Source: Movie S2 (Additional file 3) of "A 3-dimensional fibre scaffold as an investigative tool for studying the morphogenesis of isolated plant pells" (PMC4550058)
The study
The authors put isolated Arabidopsis thaliana cells, from liquid cultures of seed-derived callus, into a 3D scaffold of PET microfibres (about 10 µm wide) and finer PLA nanofibres, and image the cells and their cytoskeleton there.

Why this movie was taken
It is a proof of concept for 4D (3D plus time) confocal imaging of microtubules in a live cell inside the scaffold. Green is GFP fused to the microtubule-binding domain of mouse MAP4; the line is most likely 35S::GFP-MBD, though the caption does not name it. PET microfibres are autofluorescent and can also be seen; nanofibres cannot be visualised. No drug or added treatment is mentioned. Single panel, 3D view with axes in µm (X and Y nearly 90, Z 55). A clock in seconds is printed: 18 frames, 0 to 979.2 s, about 58 s apart if evenly spaced. A white arrow, present in the first frame but not the last, marks the plus end of one microtubule.

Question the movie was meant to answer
Can single microtubules be followed over time in a cell inside the scaffold, and what does the marked end do?

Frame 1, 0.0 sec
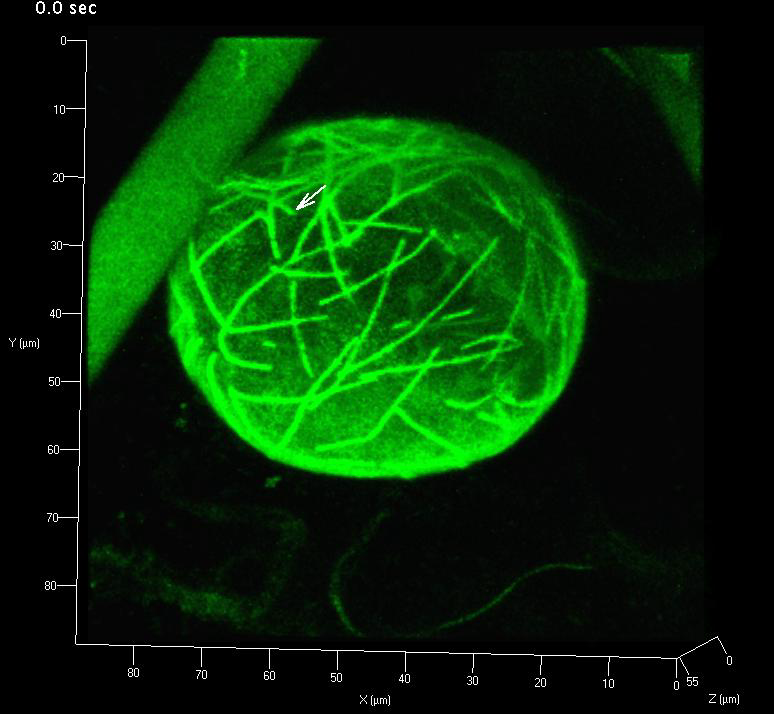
This is an isolated Arabidopsis callus cell held among PET microfibres, with its microtubules reported by GFP fused to the MAP4 microtubule-binding domain. In interphase plant cells, microtubules lie just under the plasma membrane. Known work shows that many are nucleated by γ-tubulin complexes on existing microtubules, that their plus ends switch between growth, pause and shrinkage while minus ends lose subunits more slowly, and that the array guides cellulose synthase and so biases the direction of expansion. The experiment asks whether one plus end, the arrowed one, can be followed through these changes in 3D.

At time zero the cell is rounded, roughly 60 by 50 µm, and lies close against a fibre. Its cortical array is sparse and poorly aligned: straight and curved microtubules cross at many angles, some meeting at branch-like junctions, with no dominant direction. That fits a cell without strong polarity, though one frame cannot show how it is growing. The thickest strands are probably bundles, which this reporter can promote, and the dense rim partly reflects viewing the cortex edge-on. Diffuse signal between strands probably includes unbound reporter. The arrowed microtubule ends as a short spur from a crowded cluster near the fibre; its plus-end identity comes from the authors, since a still cannot reveal polarity.

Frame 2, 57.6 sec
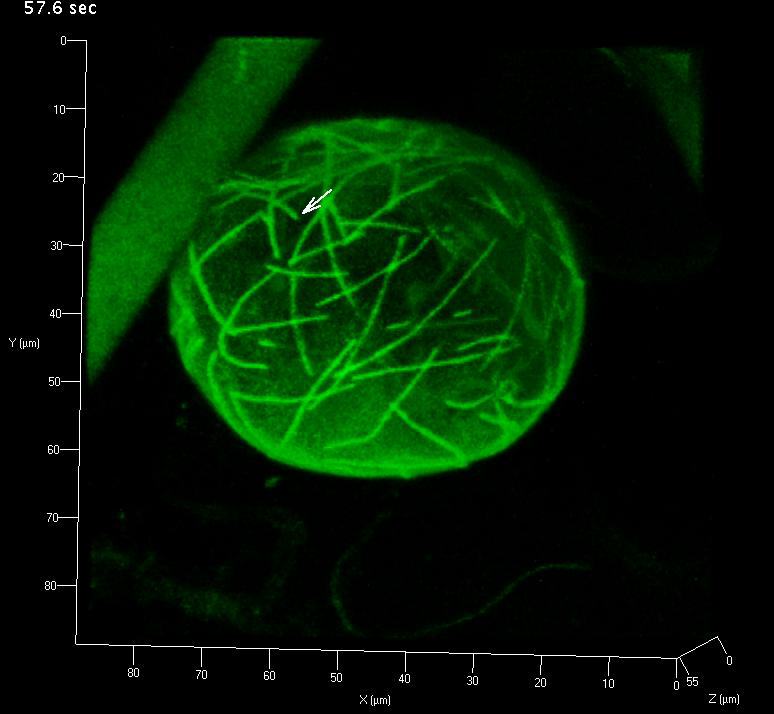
The cortical array is remodelling end by end while most of its framework stays put. The arrowed plus end has grown about 1 µm into the clear cortex beyond its cluster. That is slow beside the several µm per minute often measured in Arabidopsis, so it may have paused between frames, or the MAP4 domain may be damping its dynamics.

Other microtubules lose polymer meanwhile. Near the cell's lower left, one end has drawn back about 3 µm from the strand it had met, and a short isolated fragment has shortened from one end. Below the arrowed cluster, a gap of about 2 µm now interrupts a curved strand. Severing at a crossover, known to involve katanin, could cause this, but so could one bundled microtubule shrinking away from another.

Growth and shrinkage side by side suggest that ends are regulated individually. The general dimming includes the autofluorescent fibre, so it does not indicate depolymerisation.

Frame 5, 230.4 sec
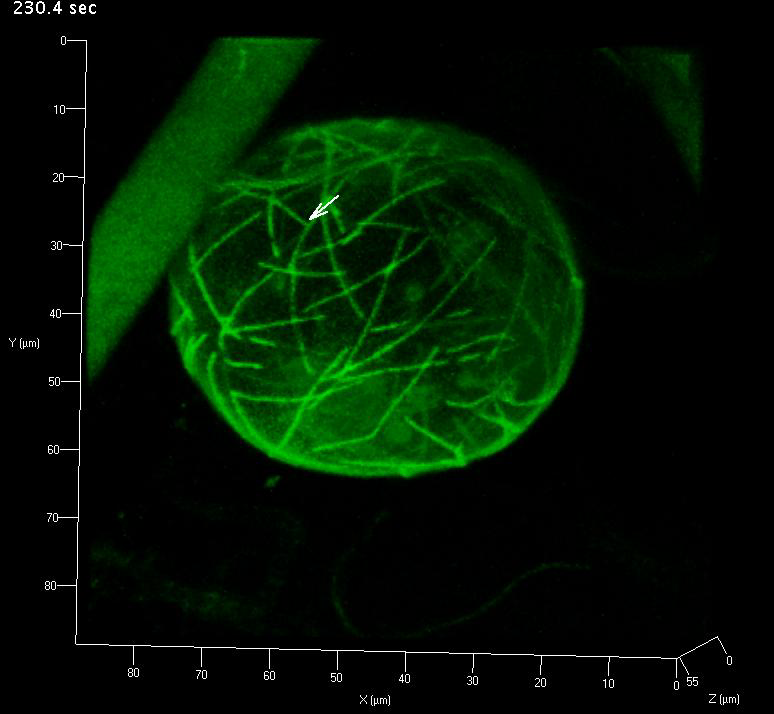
The array is now showing both sides of dynamic instability: slow, steady elongation and abrupt loss. The arrowed plus end has advanced about 2 µm in under three minutes and reached a curved microtubule. In cortical arrays, such meetings can end in bundling, crossover or catastrophe; none has clearly followed yet. Several other free ends have extended at a similar 0.5-0.7 µm per minute. This steadiness makes the pause suggested earlier less likely, and points to slow growth, perhaps from reporter stabilisation or local conditions.

Shortening can be faster. Near the lower cortex, a side branch stayed joined to its neighbour until 172.8 s, then lost about 3 µm from the junction within one interval. On the fibre side, a hooked strand broke over the same interval, leaving its tail as a separate fragment, by severing or by depolymerisation within a bundle. Beside it, a short piece has lengthened by over 1 µm, mainly at its fibre-facing end. The mid-cell fragment that shrank by about 2 µm earlier has regained nearly 1 µm, consistent with rescue.

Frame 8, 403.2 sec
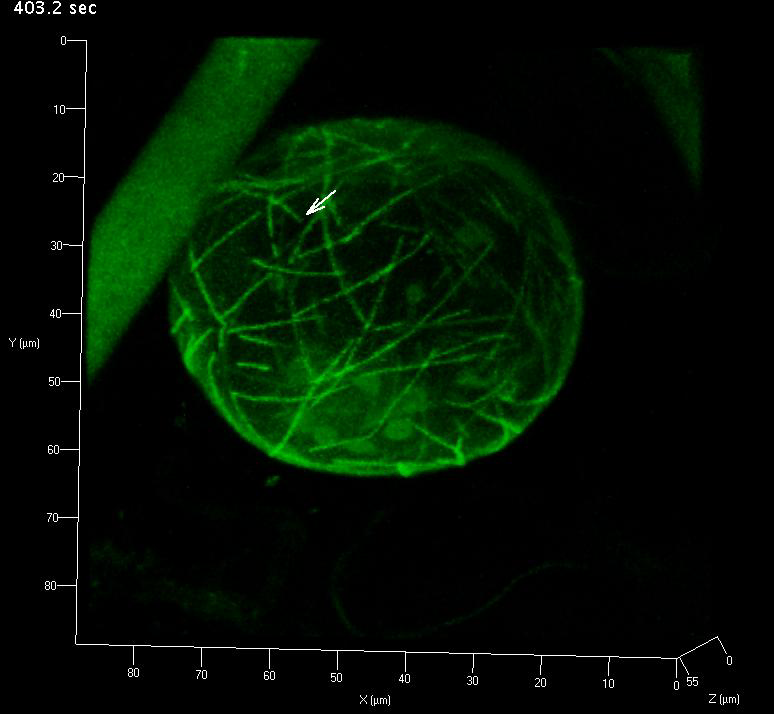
The arrowed plus end has stopped growing since reaching the curved microtubule. It stays at the contact until 288.0 s, then draws back by about 1 µm by 345.6 s and roughly 1.3-1.8 µm in all by 403.2 s, opening a small gap. It neither crosses nor turns along its neighbour. In other plant cells, steep encounters like this one favour crossover or catastrophe over bundling (PMC4715342), so the collision may have triggered the switch. But the net retreat, about 1 µm per minute or less, is far slower than the 18.7 µm per minute measured for shrinking plus ends in Arabidopsis cotyledons (PMC5443160), so a pause with modest loss also fits.

Elsewhere, growth is knitting the array together. In mid-cell, one free end gained about 2 µm, again near 0.65 µm per minute, and another lengthened until it met a steep strand. On the side away from the fibre, gaps between short pieces have closed into longer, nearly parallel strands, probably through end growth and overlap. Loss continues too: an upper side branch shed about 2-3 µm from its junction between 288.0 and 345.6 s, leaving a detached piece. Such local gains and losses can rearrange an array without moving whole microtubules.

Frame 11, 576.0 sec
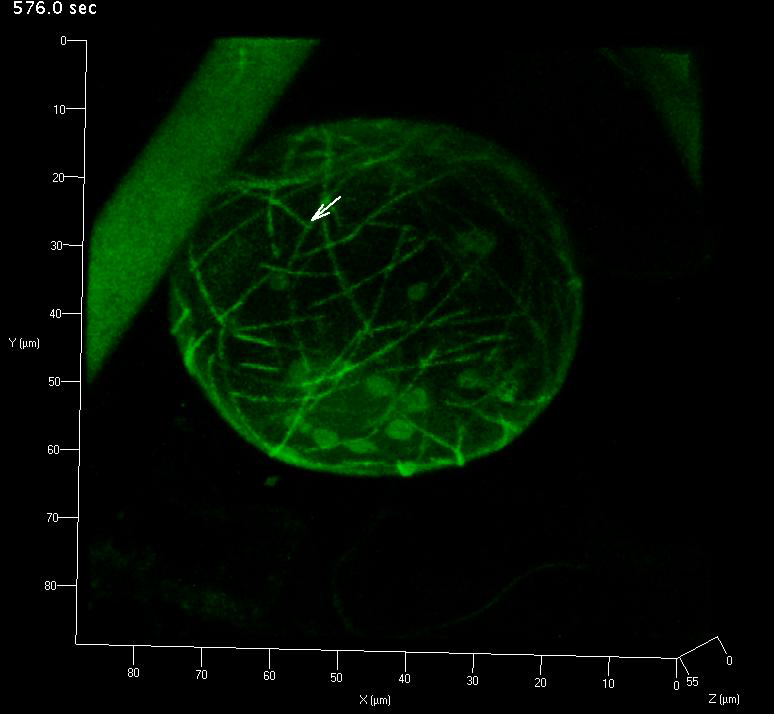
The arrowed plus end has resumed growth, so its earlier retreat was a brief setback and not a full catastrophe. It regained roughly 1.3-1.8 µm in 115 s, about 0.7-0.9 µm per minute, and from 518.4 s it again touches the curved microtubule, where the two look like a bent junction. The overlaid arrow hides that neighbour just beyond the contact, so its apparent end there need not be real.

The rest of the array still pairs slow gain with abrupt loss. On the fibre side, two short pieces grow from opposite ends by about 0.6 and 1.2 µm, and an oblique strand has become two to three times brighter along its base than farther out, probably because a second microtubule has joined it. The upper side branch has refilled the gap at its junction, consistent with regrowth. A long diagonal held its crossing until 518.4 s, then lost about 3.5 µm from its lower end by 576.0 s, suggesting catastrophe or release by severing.

Rounded bodies, perhaps plastids, now stand out because the surrounding reporter signal has dimmed while their own signal has held nearly steady; GFP bleaching against steadier autofluorescence could explain this without depolymerisation.

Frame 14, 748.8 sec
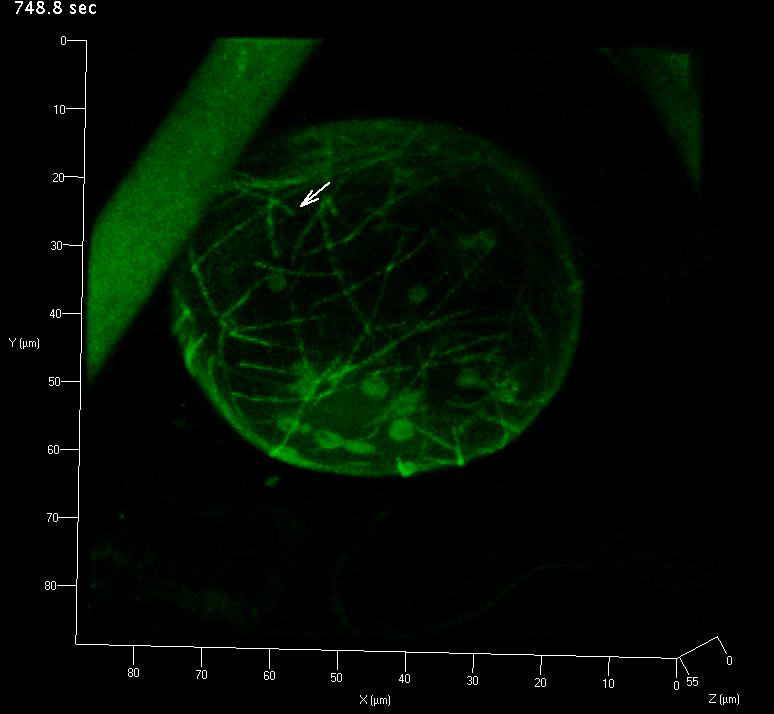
The arrowed plus end now undergoes what looks like a true catastrophe. It stays at the bent junction through 691.2 s with little net change, then loses about 2.5-3 µm by 748.8 s, leaving a short stub near its parent cluster. At roughly 3 µm per minute or more, this is several times faster than its growth and than its earlier small retreat. A delayed response to the contact could explain it: in Arabidopsis epidermis, catastrophes after encounters often follow a pause, though of 10-80 s (PMC4715342), and this end held for at least 173 s. Random loss of the stabilising GTP-tubulin cap remains possible; severing near the junction is less likely, because no detached piece is evident. The curved neighbour runs on past the old contact to a steep strand, so it could have acted as a barrier without being lost itself.

Slow growth continues elsewhere. On the fibre side, a short strand gains about 1.3 µm, and the brighter front on the oblique strand advances by about 1.2 µm, near 0.4 µm per minute, as expected if one microtubule is growing along another. The upper side branch has again lost about 1 µm next to its junction. Catastrophe therefore appears local to individual ends, not a collapse of the array.

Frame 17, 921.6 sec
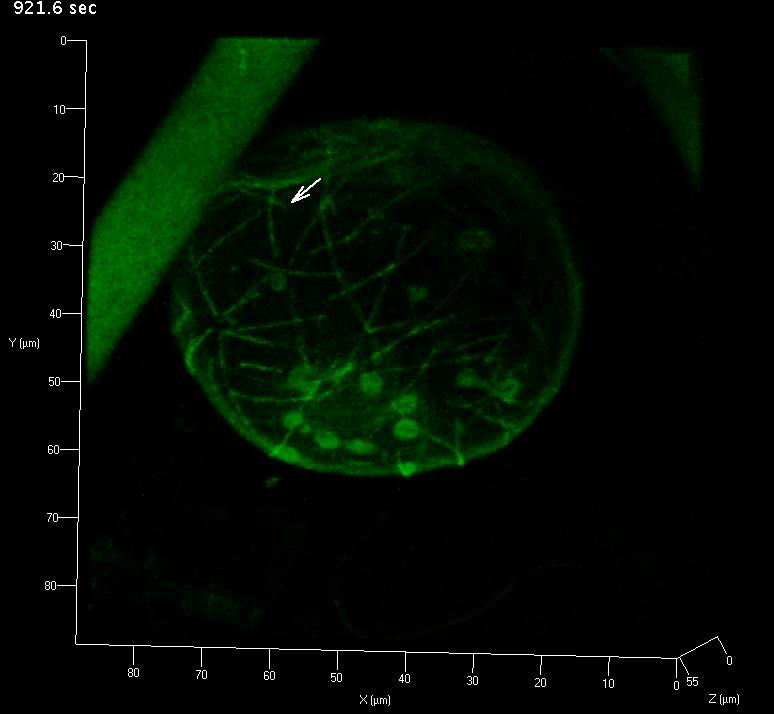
The arrowed plus end shows no rescue in this interval. After its catastrophe it loses about 1 µm more by 806.4 s, then stays short, close to its parent cluster, through 921.6 s. Its net loss fell from one interval to the next, but 58 s sampling cannot show whether shrinkage slowed or simply stopped partway, perhaps at polymer bundled in the cluster or at its nucleation site. Such a faint stub makes slight regrowth hard to exclude.

A long diagonal in the lower mid-cell is whole at 806.4 s but interrupted by 864.0 s, and a gap of roughly 2 µm remains at 921.6 s. Severing followed by end loss could cause this, as could shrinkage of one member of an overlapping bundle. On the fibre side, the brighter front on the oblique strand advances again to 864.0 s while a fainter thread continues beyond it. By 921.6 s a short tip forks off this strand, so the growing microtubule has probably left its partner. A long-lived gap in the strand below the arrowed cluster has meanwhile filled.

Other long strands hold their positions, so the framework persists despite the fading. The rounded bodies stay relatively bright, which still favours reporter bleaching over general depolymerisation.

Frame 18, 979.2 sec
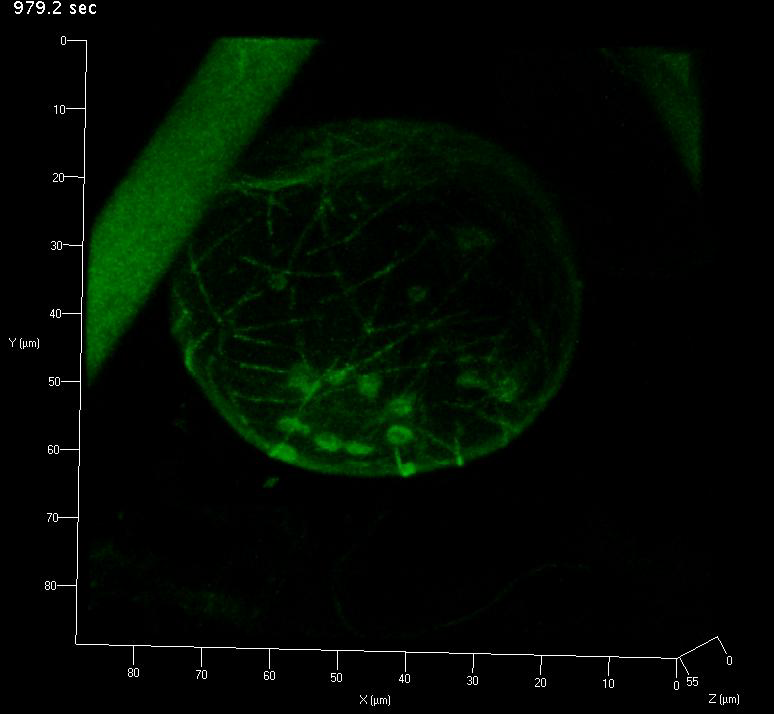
The arrowed plus end shows no clear rescue. With the arrow gone, its stub is still visible at the parent cluster, but it differs from the preceding interval by only about 0.3 µm and matches its length at 806.4 s. In such faint signal that is not resolvable growth.

Gain and loss continue elsewhere. The gap in the long diagonal of the lower mid-cell has largely refilled within one interval. Regrowth after rescue fits, as does a new end extending along the bundle, though the refilled stretch is thin. Meanwhile, the strand below the arrowed cluster is interrupted again for about 1.5 µm, where it had a gap earlier, and a faint lower piece remains. The fibre-side oblique strand has lost the thin thread beyond its fork, roughly 2 µm, while the forked tip persists. A long steep strand is now patchy, which bleaching or local loss could explain. One rounded body shifts by about 1 µm while others move less, so these bodies are not fixed in place.

Over 979 s, one end could be followed through growth, contact, pause and catastrophe while the array's framework persisted. These sparse samples suggest, but cannot prove, that the contact triggered its catastrophe.

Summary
In this isolated Arabidopsis callus cell, cortical microtubules form a sparse, mostly unaligned array beneath the plasma membrane, reported by GFP fused to the MAP4 microtubule-binding domain. Individual ends gain or lose polymer while the array's framework lasts, so the cell can rework its array locally without dismantling it.

From 0 to 230.4 s, the arrowed plus end grew about 2.5 µm and reached a curved microtubule. It stayed there until 288.0 s, drew back by roughly 1.3-1.8 µm by 403.2 s, then regrew to the contact by 518.4 s. After holding through 691.2 s, it lost about 2.5-3 µm by 748.8 s and about 1 µm more by 806.4 s. It then stayed short through 979.2 s, with no resolvable regrowth.

Other ends typically grew at 0.4-0.7 µm per minute, while several strands lost about 3 µm within one interval. The cell's outline barely changed. Microtubule signal faded while the rounded bodies kept nearly steady signal, which favours reporter bleaching over general depolymerisation.

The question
The movie answers this partly. Tracking is convincing: the marked end can be followed in the scaffold from 0 to 748.8 s. It grows (0-230.4 s), meets a neighbour, pauses with a small retreat and regrowth (288.0-518.4 s), holds at the contact, then shortens abruptly (691.2-748.8 s), as expected of dynamic instability.

Less is certain about mechanism. In Arabidopsis epidermis most catastrophes follow encounters, often after a pause, which averaged 19 s (PMC4715342); this end held for at least 173 s. The strand could be a small bundle, and its polarity rests on the authors' label. Sampling at 58 s can hide brief switches, so the rates are net values, and they are also foreshortened on a curved surface. The arrow covers part of the neighbour at the contact, and fading limits what can be said of the final stub. One event cannot show that contact caused catastrophe.

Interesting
First, growth is roughly tenfold slower than the 7.4 µm per minute measured for plus ends in Arabidopsis cotyledon cells, and closer to the 1.1 µm per minute of their minus ends (PMC5443160). The MAP4 domain may damp dynamics, or the cell may be cool or light-stressed. I am fairly sure of slow net growth, but not of its cause. Imaging every few seconds with a tubulin or EB1 reporter, at controlled temperature and lower light, would separate these.

Second, on the fibre side, several short strands lengthen, two of them from opposite ends, and by 576.0 s lie nearly parallel, still visible at 979.2 s. Nearby, a brighter front creeps along an oblique strand from 518.4 s and forks off by 921.6 s, probably one microtubule bundling along another and then leaving it. This could be local ordering, perhaps influenced by the nearby fibre or by cortical curvature. The alignment is visible, but a fibre effect is a guess. Comparing alignment beside and away from fibres, across many cells and over hours, would test it.

Third, rounded bodies become conspicuous near the lower cortex. From 288.0 s their signal stays nearly constant as the surroundings dim, so they are mostly unmasked by fading and need not be gathering, although some shift by about 1 µm between frames. They may be plastids; my confidence in that identity is low. A plastid marker, with and without actin disruption, would tell.

